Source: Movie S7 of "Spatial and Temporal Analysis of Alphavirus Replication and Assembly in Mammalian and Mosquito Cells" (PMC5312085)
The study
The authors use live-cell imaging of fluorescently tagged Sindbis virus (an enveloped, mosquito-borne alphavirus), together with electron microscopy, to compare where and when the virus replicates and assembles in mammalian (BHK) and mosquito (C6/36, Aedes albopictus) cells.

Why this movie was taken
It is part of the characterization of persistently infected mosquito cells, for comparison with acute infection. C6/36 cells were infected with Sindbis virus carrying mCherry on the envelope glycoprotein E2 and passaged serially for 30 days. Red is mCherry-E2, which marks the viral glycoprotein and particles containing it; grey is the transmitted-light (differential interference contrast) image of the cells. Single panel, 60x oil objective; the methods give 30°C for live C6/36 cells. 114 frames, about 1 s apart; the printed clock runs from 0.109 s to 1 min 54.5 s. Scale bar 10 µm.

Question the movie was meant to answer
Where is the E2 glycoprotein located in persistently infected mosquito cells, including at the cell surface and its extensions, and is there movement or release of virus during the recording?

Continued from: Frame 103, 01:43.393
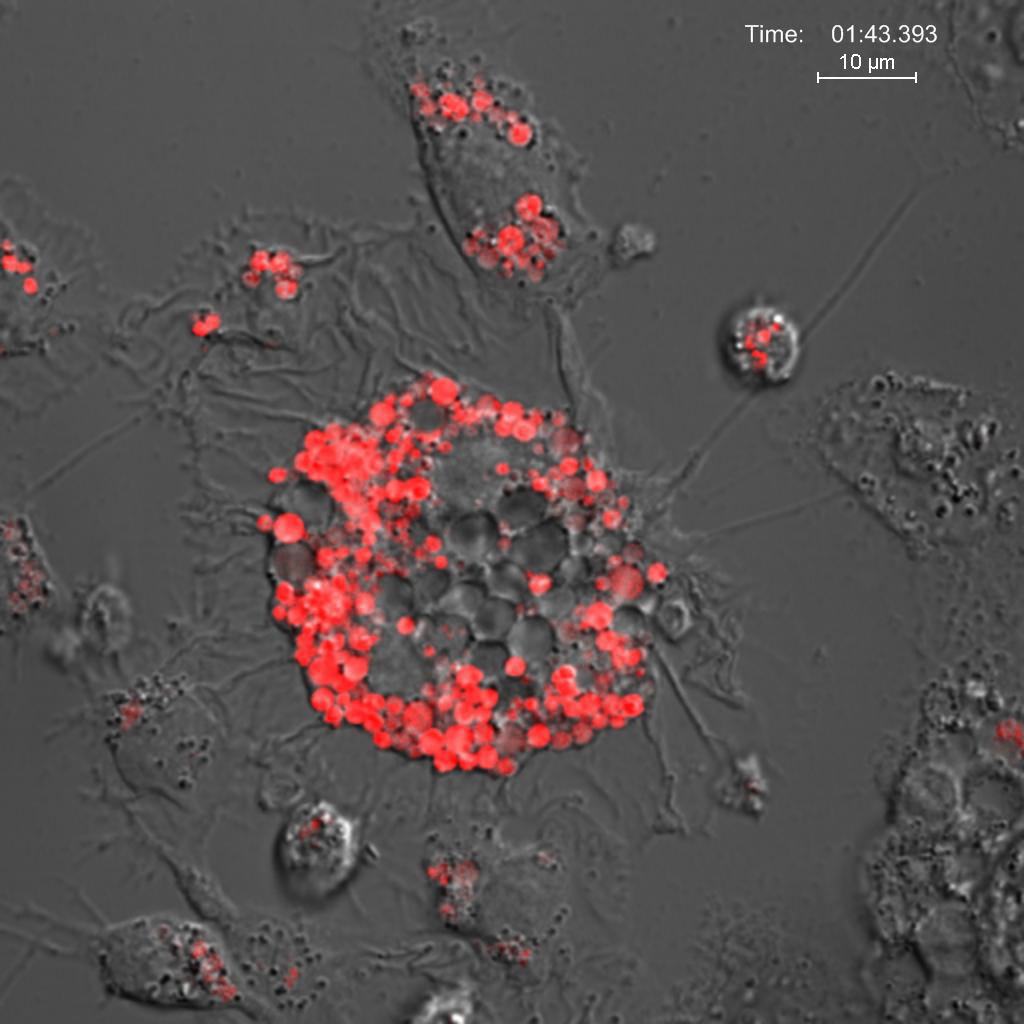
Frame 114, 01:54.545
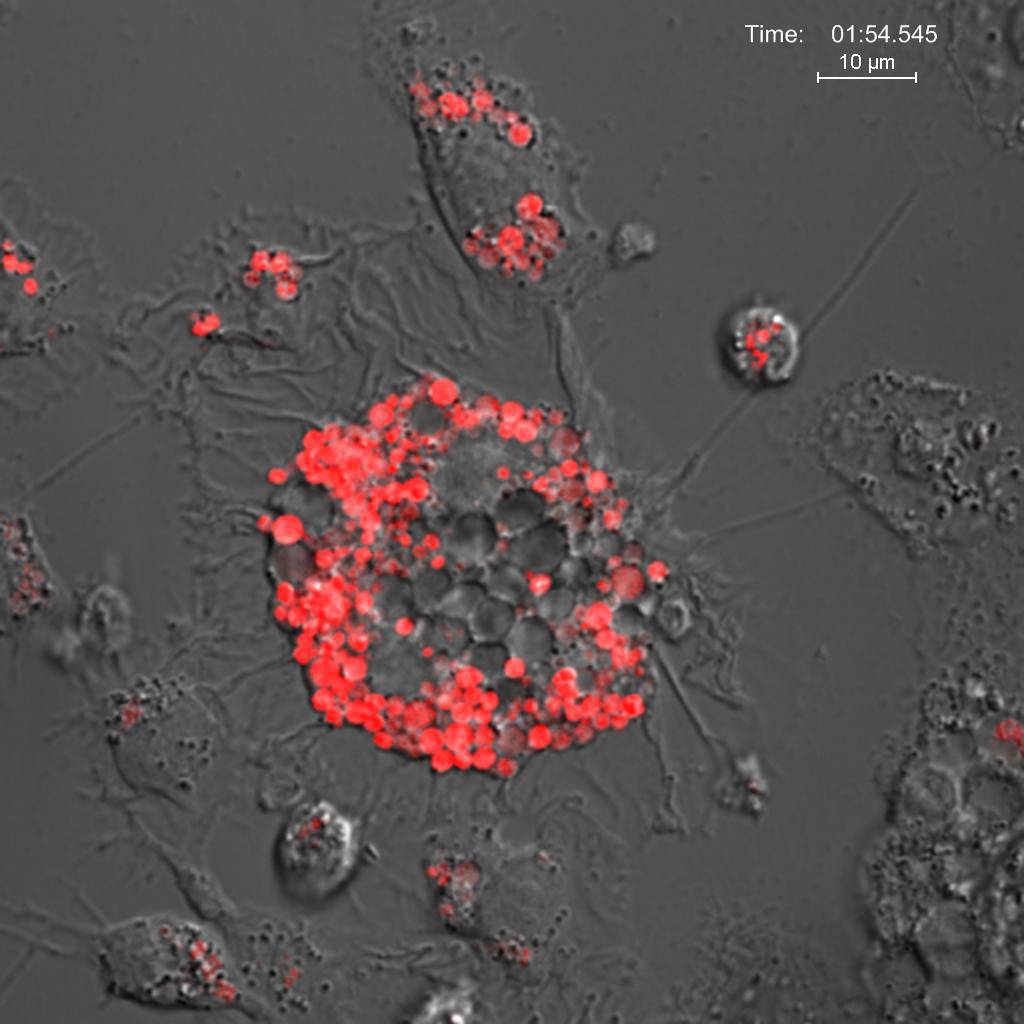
The giant cell ends the recording with its E2 stores still inside and in nearly the same arrangement, but one side has shifted. From first to last frame, E2 compartments along the margin facing the rounded neighbour moved inward by up to about 1 µm and the unlabelled organelles there by about 0.6 µm, while the opposite margin barely moved. The small body beside the smooth region went furthest, about 2.5 µm in all, roughly 1 µm of it shared with its surroundings. None of this motion was toward the surface.

E2 also forms no continuous rim along the surface of any cell, even where compartments lie just beneath the giant cell's edge. Surface budding in mammalian cells is typically accompanied by E2 at the plasma membrane, although this mCherry tag slows its arrival and lowers its amount there (PMC4690852). These cells probably keep most of their detectable E2 in internal vacuoles or degradative bodies. A thin surface layer could still be too faint to see beside such bright stores.

Across nearly two minutes, no E2 visibly travels along a process or leaves a cell. This argues against frequent discharge of large compartments, but not against slow release or the exit of single virions.

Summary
In these mosquito cells, Sindbis glycoprotein E2 accumulates in large internal compartments, and over nearly two minutes the cells hold it there. From 00.109, one giant cell about 40 µm across is packed with E2 bodies, many 1–3 µm wide, around a group of vacuoles with little or no E2. Its neighbours carry small clusters or almost none. In other work, persistently infected C6/36 cells keep much E2 in large cytopathic vacuoles while making virus at a reduced, steady rate (PMC8399458), so these bodies may be such vacuoles. They could also be lysosomes in which mCherry outlasts the virus. In the study's acute mosquito-cell recording, about half of the E2-bright area overlaps an acid marker, so the two need not be separate.

The compartments keep their neighbours, but one side of the giant cell shifts inward: its E2 bodies move up to about 1 µm and its unlabelled organelles about 0.6 µm, most quickly between 42.643 and 57.846 and hardly at all from 01:28.205 to 01:43.393. The opposite margin stays still. Because labelled and unlabelled organelles move together, slow flow or a shape change is likelier than transport of E2. One small body beside a smooth region creeps about 2.5 µm and brightens strongly through 01:28.205, probably by rising into focus, while another among the vacuoles dims.

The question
The movie answers the question partly. It is clear on location: nearly all detectable E2 lies in internal compartments, as every frame from 00.109 to 01:54.545 shows. No cell has a continuous E2 rim. Extensions carry very little: faint E2 in a small body at the end of one of the giant cell's processes, present from 00.109 and dimming slowly, and a barely detectable signal on a neighbour's process or membrane fold, clearer from about 01:13.032. Neither travels.

Movement is slow and never directed to the surface. No release or transfer is seen, although transfer along long extensions is known in persistently infected C6/36 cells (PMC8399458). The study's acute recording at 24 h shows more than ten times as many small E2 spots per area around the cells, but the display settings differ and this one's dark floor may hide faint particles. Slow release, single virions and a thin surface layer remain possible.

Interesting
1. E2 load differs greatly between neighbours. Persistence may include cells that restrict replication, have cleared virus or carry genomes that lost mCherry. The difference is certain, its cause unknown. RNA FISH for viral genomes with E2 antibody staining, and following single cells over days, would separate these.

2. Strongly and weakly labelled compartments touch without visibly mixing, in the giant cell and its elongated neighbour. They may differ in age, virus content or degradation. I am confident that they differ, but not why; the brightest are saturated, so their contents cannot be compared. Lysosomal markers, a pH-sensitive tag and correlative electron microscopy would show which hold intact virions.

3. The giant cell contains many vacuoles and two smooth regions that may be nuclei. It could have arisen by fusion, failed division or stress-related enlargement; my confidence is low. A neighbour just as vacuolated holds little E2, so vacuoles alone do not reflect E2 load. DNA and membrane stains, mixing of differently labelled cells, and counts in uninfected cultures of the same age would test this.

